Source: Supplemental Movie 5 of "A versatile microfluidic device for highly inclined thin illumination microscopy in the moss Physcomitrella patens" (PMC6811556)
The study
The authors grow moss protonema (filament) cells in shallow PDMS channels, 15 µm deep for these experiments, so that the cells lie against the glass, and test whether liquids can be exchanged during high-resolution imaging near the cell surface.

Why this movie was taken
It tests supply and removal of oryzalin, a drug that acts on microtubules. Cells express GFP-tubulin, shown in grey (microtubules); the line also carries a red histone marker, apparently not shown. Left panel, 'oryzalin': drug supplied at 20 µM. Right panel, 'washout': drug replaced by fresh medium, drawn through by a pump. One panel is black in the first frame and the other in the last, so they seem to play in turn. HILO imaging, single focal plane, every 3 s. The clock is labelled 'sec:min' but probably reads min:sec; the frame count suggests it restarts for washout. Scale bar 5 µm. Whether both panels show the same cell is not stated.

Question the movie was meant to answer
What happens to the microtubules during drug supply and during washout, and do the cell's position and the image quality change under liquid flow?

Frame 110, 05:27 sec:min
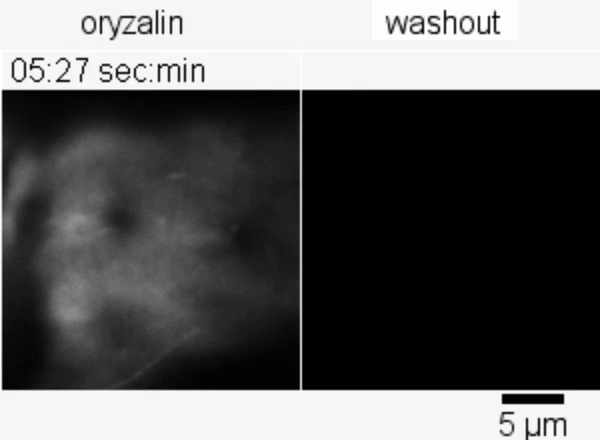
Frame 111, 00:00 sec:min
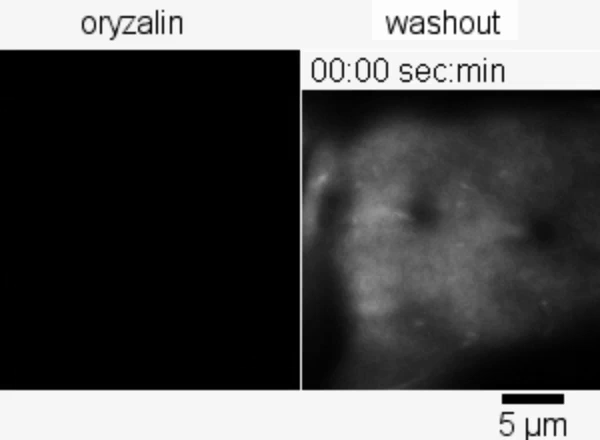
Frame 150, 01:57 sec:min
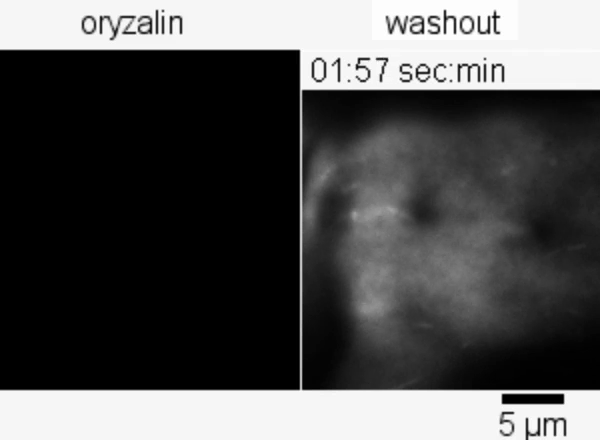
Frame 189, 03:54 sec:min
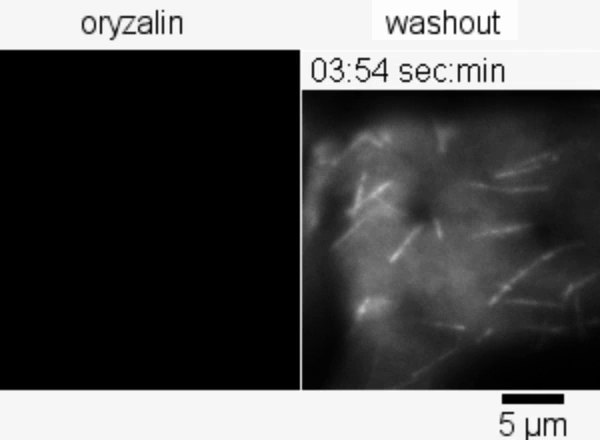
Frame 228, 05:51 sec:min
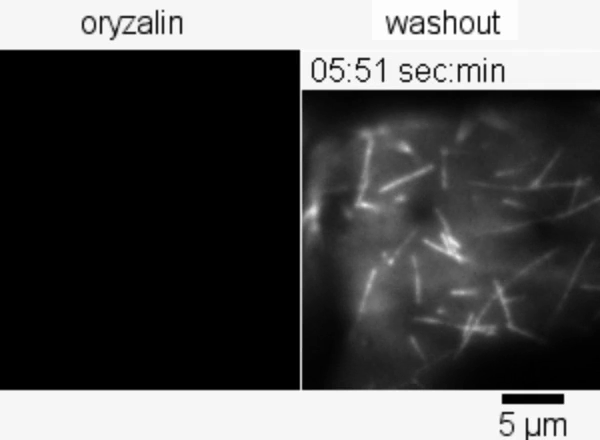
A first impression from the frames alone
The brightest early regrowth returns to the two places that held the brightest bundles before oryzalin. Seen: at oryzalin 00:00 the brightest structures are the flank crossing beside the left-hand gap and the bundle lower on the same flank. With almost no polymer left, both places still have brighter GFP-tubulin patches (for example 03:30-05:27). During washout the first persistent streak appears at the upper place and the brightest early bundle (04:39-05:03) at the lower one, both within roughly a micrometre of the originals by eye. Known: dispersed gamma-tubulin nucleates plant cortical microtubules, so a fully dissolved array would not be expected to keep a spatial memory. Inference: nucleators, bundlers, drug-resistant seeds or a local tubulin reservoir may stay anchored at these sites. Thicker in-focus cytoplasm or uneven HILO illumination along this flank is the main alternative.

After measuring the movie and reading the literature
Regrown microtubules look brightest where cytoplasm glows brightest
In one moss cell, some bright microtubules reappear after drug washout near earlier bright spots, but those spots lie where the whole image glows brightest, and only 1 or 2 of about 20 new microtubules start there, no more than chance allows.

The first reader saw that bright regrowth after oryzalin washout lies near two places that were bright before the drug, and asked whether the cell remembers its old array. The decisive tests, more washout cells, a free fluorophore and labelled gamma-tubulin, are not available; this is one cell and one washout.

The coincidence is partly real. Both panels show the same cell, offset by about 0.56 µm. Once registered, the pre-drug bright crossings and the soft patches seen in drug agree to within about 0.8 µm.

The details weaken the claim of return. The upper streak is present at the first washout frame, before polymer returns, so it is residue or out-of-focus signal, not first regrowth. The first sharp filament nearby begins about 2.5 µm away. The lower bundle comes from two filaments: one starts at the lower-left edge, the other beside the gap; they meet at frames 203-205 and the junction then nearly doubles in contrast, although the lower filament was already bright. In all 10 frames sampled from 220 to 265, the brightest spot is about 6 µm from either site.

Is there memory overall? Of 17-21 detected new filaments, 1 starts within 1 µm of the two original sites, and 2 if a third flank vertex is counted. That second count is suggestive against uniform chance (p 0.06-0.08) but not against haze-weighted chance (p 0.16-0.44). Origins show no preference for former polymer. Old and new maps correlate weakly, and the correlation disappears once haze is regressed out; the same test detects the old array early in drug treatment. In four of four untreated cells, recurrence of bright places also shrinks after haze correction.

Filament contrast is about three times higher in the brightest haze than in the dimmest. The best account is that this flank looks bright in every state, plus one meeting of two filaments. Two cautions count against it: new filaments do not start preferentially in bright haze, so haze explains brightness, not origin; and haze is itself GFP-tubulin, so correcting for it could conceal a real tubulin store. Cause, thickness or focus or illumination, is untested.

The source's Figure 2A arrows new filaments in this very cell, on the flank and elsewhere, without comparing them with the old array, and describes the network as endoplasmic. Edge nucleation in Arabidopsis (PMC3212562) is the nearest opened precedent. One lower-left vertex remains a weak lead, about 7%.

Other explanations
1. Anchored nucleators or bundlers (spatial memory). For: 2 of 17-21 origins within 1 µm of three flank maxima, p 0.06-0.08 against uniform chance; lower vertex bright again at frames 280-295. Against: p 0.16-0.44 against haze-weighted chance; no whole-map memory; one parent of the lower bundle grew in from the gap. About 8%.
2. Local tubulin reservoir. For: soft patches at these places in drug. Against: the whole flank is bright; origins do not favour haze. Untested without a free fluorophore. About 8%.
3. Drug-resistant seeds. For: the upper place carried a horizontal filament to about frame 56-80, and a streak there is visible at washout 0 s; a thin remnant lower right lasts to frame 108. Against: no resolved filament at either flank place at frames 90-108. A seed below resolution cannot be excluded. About 6%.
4. Fixed cell edge where filaments end and cross. For: lower vertices lie at the boundary (213-218, 60-63). Not separable from 1; likely a contributor to the best explanation.
5. Saturation or repeated frames: at most 0.05% of pixels saturated, no identical frames; rejected.

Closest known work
Nearest opened: PMC3212562 (passages). Arabidopsis cell edges gather gamma-tubulin complex parts and nucleate microtubules. Same: an edge as a preferred site. Different: new crosswalls, labelled nucleators, another species; no before/after drug comparison in the passages read. PMC6811556 (opened): same cell and arrows, no comparison with the old array. PMC8211667 (opened, passages): Arabidopsis microtubules are mostly nucleated from complexes on existing microtubules; does not test recovery from complete loss in the passages read. PMC3578873 (opened, summary passages only matched references): cites plant MAP65 promoting antiparallel bundling, relevant to the two-filament meeting; polarity was not measured here. PMC8298521 and PMC4171706: abstracts seen, not opened. The source's reference 24, the earlier moss nucleation assay, was not found and not read. Left as new: nothing established; only an untested lead at one vertex.

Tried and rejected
Registration, drift, saturation and duplicate-frame checks. Map correlation raw, haze-divided and haze-regressed with 144 shifts and positive controls: raw p 0.04 (204-215) and 0 (260-290) became 0.36 and 0.13 after regression. Origin percentiles and origin distances to 2, 3 and 12 old maxima under three chance models. Brightest 5% of haze: 33% lies within 1 µm of the two sites against 1.8% of the cell; the haze-normalised brightest spot was never within 1 µm in 33 sampled frames. Horizontal kymographs at the upper site were clipped by display scaling and not used. My first statement that exceptional brightness appeared only after the two filaments met was too strong: the lower one was already bright. Limits: sites chosen after seeing them; shift controls overlap; automatic origin lists depend on threshold, were made on haze-normalised maps and may split or miss filaments; frame-1 registration is weaker (r 0.77).

